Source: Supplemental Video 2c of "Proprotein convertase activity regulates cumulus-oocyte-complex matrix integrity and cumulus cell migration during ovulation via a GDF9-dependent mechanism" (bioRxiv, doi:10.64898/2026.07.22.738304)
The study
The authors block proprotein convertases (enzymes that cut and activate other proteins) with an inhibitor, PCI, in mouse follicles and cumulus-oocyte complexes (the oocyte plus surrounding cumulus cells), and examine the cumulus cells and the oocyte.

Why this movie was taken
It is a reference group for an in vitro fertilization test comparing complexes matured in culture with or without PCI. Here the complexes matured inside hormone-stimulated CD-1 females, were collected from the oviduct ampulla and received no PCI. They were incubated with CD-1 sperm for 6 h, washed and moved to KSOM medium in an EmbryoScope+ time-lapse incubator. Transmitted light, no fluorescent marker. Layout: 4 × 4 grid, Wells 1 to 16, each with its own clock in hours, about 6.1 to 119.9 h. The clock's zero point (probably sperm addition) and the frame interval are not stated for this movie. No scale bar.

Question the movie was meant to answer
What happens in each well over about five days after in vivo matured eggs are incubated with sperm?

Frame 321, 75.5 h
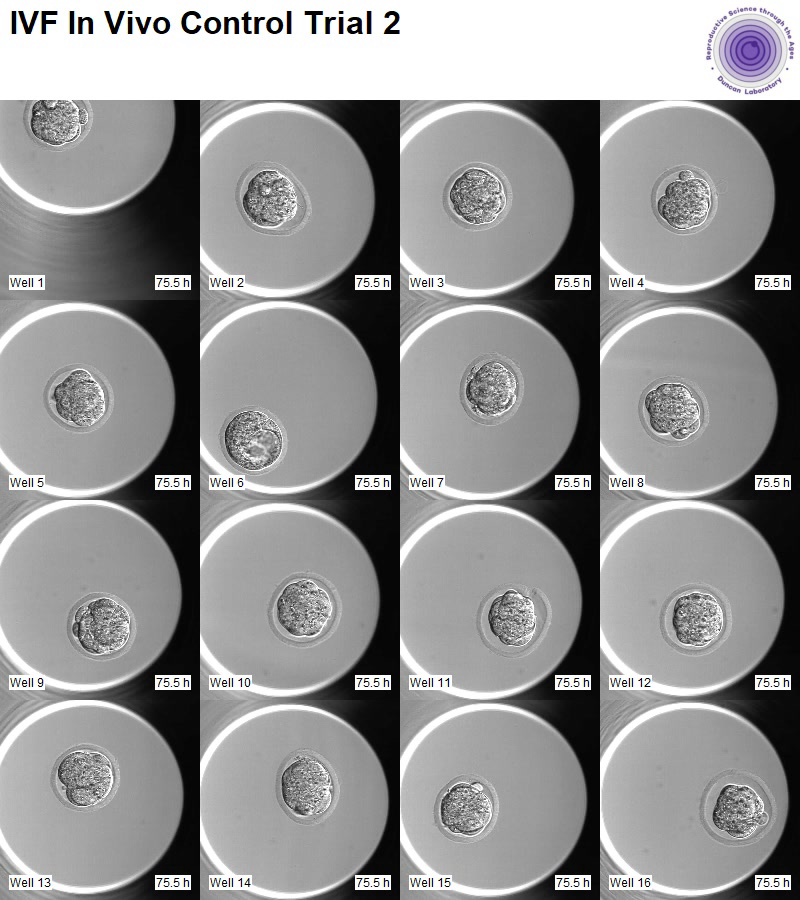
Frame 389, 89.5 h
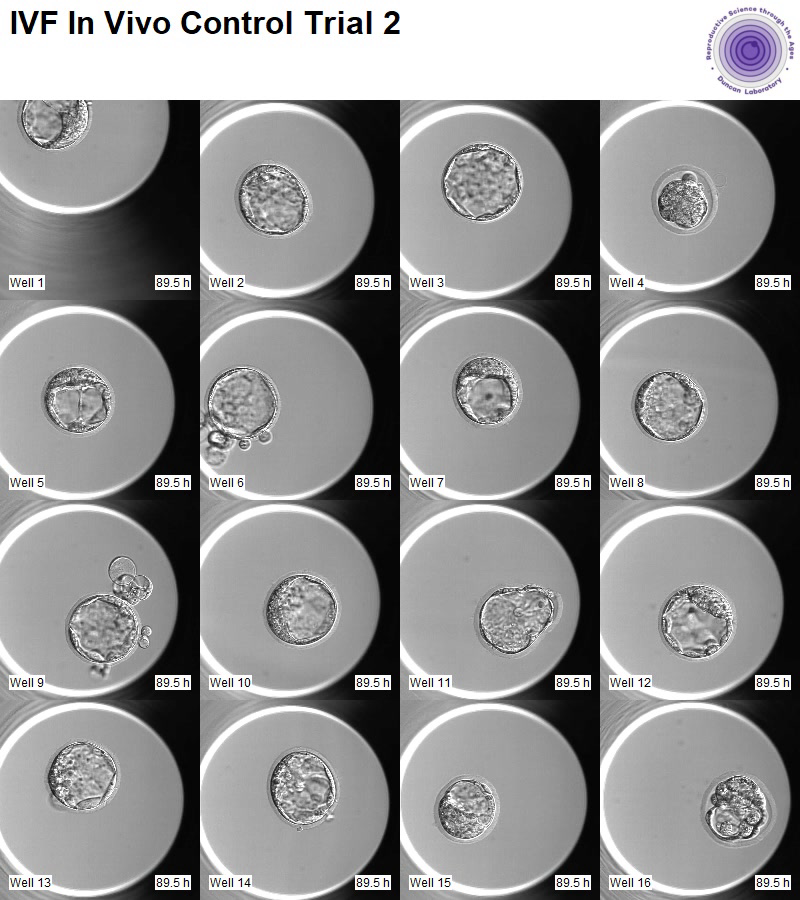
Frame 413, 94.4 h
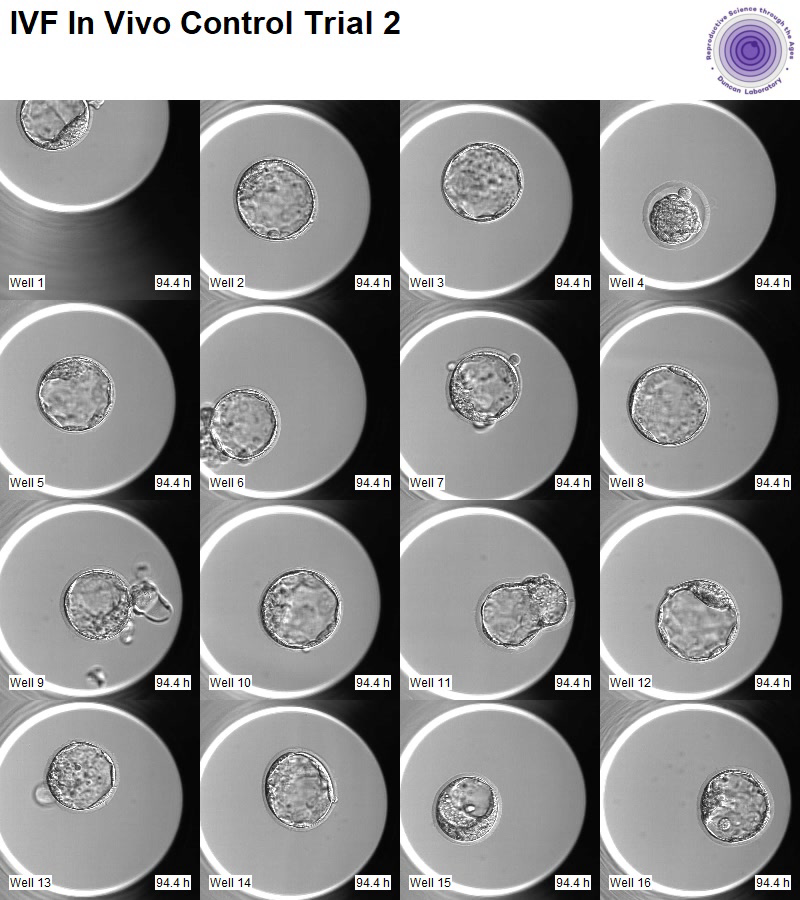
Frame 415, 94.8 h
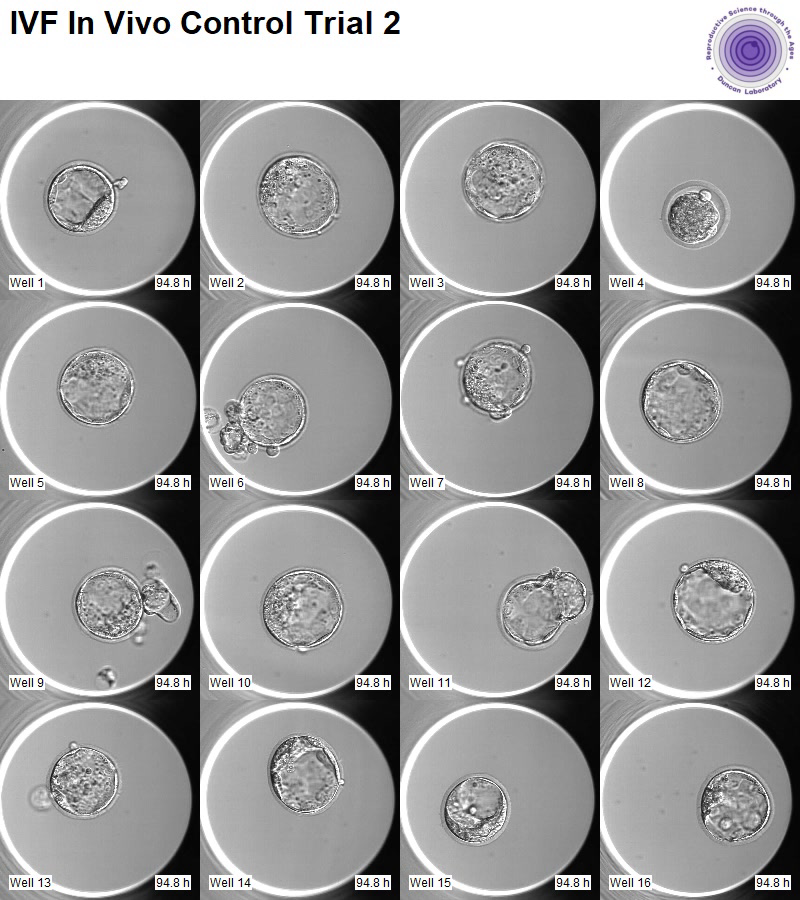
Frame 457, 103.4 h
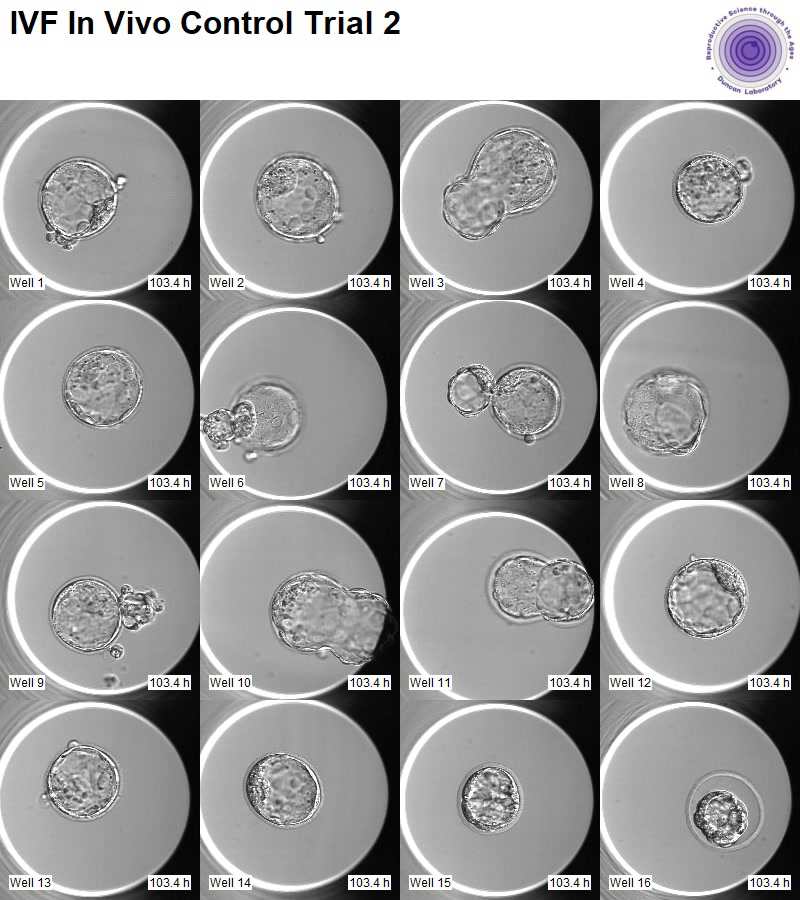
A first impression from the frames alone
Embryos that herniate soon after cavitation stay trapped, whereas those that expand long inside the zona get out. From the notes' timings, Wells 6, 9 and 4 push material through the zona only about 5-6 h after a cavity appears, and none is out by 119.8 h although Wells 6 and 9 were the first two to cavitate. Wells 2, 3, 10 and 12 wait roughly 13-32 h before buds or a broad bulge appear, and all get out or nearly out. The final coats look wide in Wells 2, 3, 10 and 11 and smaller around the retained parts of Wells 4, 6 and 9. Inference: an early small hole vents tissue and pressure before the coat has been stretched and thinned, so the fastest start gives the worst escape. Wells 11 and 13 are intermediate and the sample is tiny.

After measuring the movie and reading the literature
Small early holes and trapped mouse embryos
Three mouse embryos that squeezed through small holes in their coat soon after forming a cavity were still stuck at five days, but across all 14 scorable embryos that delay did not separate escape from entrapment, and trapping behind small openings is already known in mice.

The first reader proposed that embryos herniating soon after cavitation vent pressure, never stretch their coat (zona pellucida) and stay trapped. The test this rule needs came out against it. Across 14 scorable embryos, the lag from cavity to first bud did not separate the 6 that got out from the 8 that did not (p=0.34; p=0.31 with at least 34 h follow-up). With lags of 6.2 h or less 1 of 5 escaped, with longer lags 5 of 9 (p=0.30).

The chosen examples are real. Wells 6, 9 and 4 budded 4.3, 3.9 and 4.5 h after cavitation and 0 of 3 were out at 119.8 h. Wells 2, 3, 10 and 12 budded after 18.0, 21.8, 10.7 and 17.3 h and 4 of 4 were out. Coats at first bud measured 68-70 px against 81-88 px. But Well 13 budded after 6.2 h and escaped, Well 7 waited 13.4 h and was held, and Well 15 waited 20 h and was not out. Well 4 was followed only 22 h after cavitation.

Opening width fits the outcomes better, with limits. All 6 escapers left by a broad bulge; 0 of 5 dumbbells and 0 of 1 withdrawn narrow bud got out. Wells 5, 8 and 14 are not out and their exit type is uncertain. Measured at fixed times after exit onset, width did not significantly predict escape at about 1 or 2 h (p=0.17, 0.067); it differed at 5 h (p=0.008), when passage itself widens the neck. Small first buds also appeared in escapers 2, 10 and 12.

One embryo argues against lack of stretching as sufficient: Well 11 has a gapped coat by about 7-10 h and later leaves by that side with a thick, barely expanded coat. Well 12 opens away from its first bud. What made the holes, whether pressure vented, and whether hole size is causal are untested here.

In the two other IVF movies early budders also stay in, but no embryo escapes, so the contrast cannot be tested.

The source paper pools these embryos as 'Hatching' (Supplemental Fig 2C); Fig 1 shows no embryos. Nearest known, PMC3606362: 10-micron laser holes in mouse embryos give early hatching and more trapping. PMC4682972: 8-shaped hatching through small openings is completed in about 3% (also). PMC5911372 reports break-out away from a drilled hole, but doubts the breach as main cause.

Verdict: real in the selected wells, over-generalised as a timing rule, and small-opening trapping is already known.

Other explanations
1) Early venting stops coat stretching and so traps (the first reader's reading). Seen for: W4, W6, W7, W9 coats stay small; rho 0.69. Against: W11 escaped from a thick unexpanded coat, W13 escaped after a 6.2 h lag, W7 was trapped after 13.4 h, p=0.34. Contributing role about 45%; sole cause about 10%. Pressure and thinning untested.
2) Censoring at 119.8 h: W4 (22 h after cavitation), W15 (32 h), W5 and W8 (in exit). Not W6 and W9 (39-40 h after first bud). About 35% for part of the pattern.
3) Embryo quality: W13, W15 and W16 collapse, yet W13 escapes. About 15%.
4) Selection and chance: seven wells chosen after outcomes were visible; W5, W7, W8, W14, W15 left out. Likely inflates the contrast.
5) Image artefact: field shifts (Well 1; about 94.6 h) cannot create buds that persist over many frames. Under 2%.

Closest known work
Nearest: PMC3606362 (passages opened). Ten-micron laser holes in mouse morulae gave early hatching but more trapping (complete hatching 19/109, 14/109, 12/110 against 44/108 controls), worse with more holes; adequate 20-micron holes raised complete hatching. Differs: holes made by laser.
PMC4682972 (passages opened): in cultured mouse embryos, 8-shaped hatching through openings under 25 microns was completed in 3-3.6%, U-shaped in 73-80%; includes IVF, no drilling.
PMC5383253 (passages opened): time-lapse of IVF mouse embryos in KSOM, same 8/U split; embryos with multiple small holes excluded.
PMC5911372 (passages opened): fertilized embryos start about 72 h and take about 42 h, leaking at a breach attributed to sperm; drilled parthenotes bud at the hole, then break out elsewhere. But it concludes the sperm-like breach is NOT the main cause of different hatching, which counts against a simple hole-only account.
Left as new: only per-embryo lag and coat size in 14 undrilled IVF embryos, and one embryo escaping by an early wide gap.

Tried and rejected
Lag vs outcome: p=0.34 and 0.31; short vs long lag, Fisher p=0.30. Coat size at first bud vs outcome p=0.57, vs exit type p=0.24. Lag vs exit type p=0.30. Exit width about 1 h and 2 h after onset vs outcome: p=0.17, 0.067. Visible marks of holes before herniation in W6, W7, W9, W13, W14: none resolved. A loop on Well 4's coat near the later bud, perhaps a sperm tail: coat moved, n=1, dropped. First segmentations used a wrong row geometry, corrected; tiles in 6-7 are offset but readable. Neck measurement failed for W6. Not run, impossible here: longer culture, calibrated coat thickness, laser drilling.

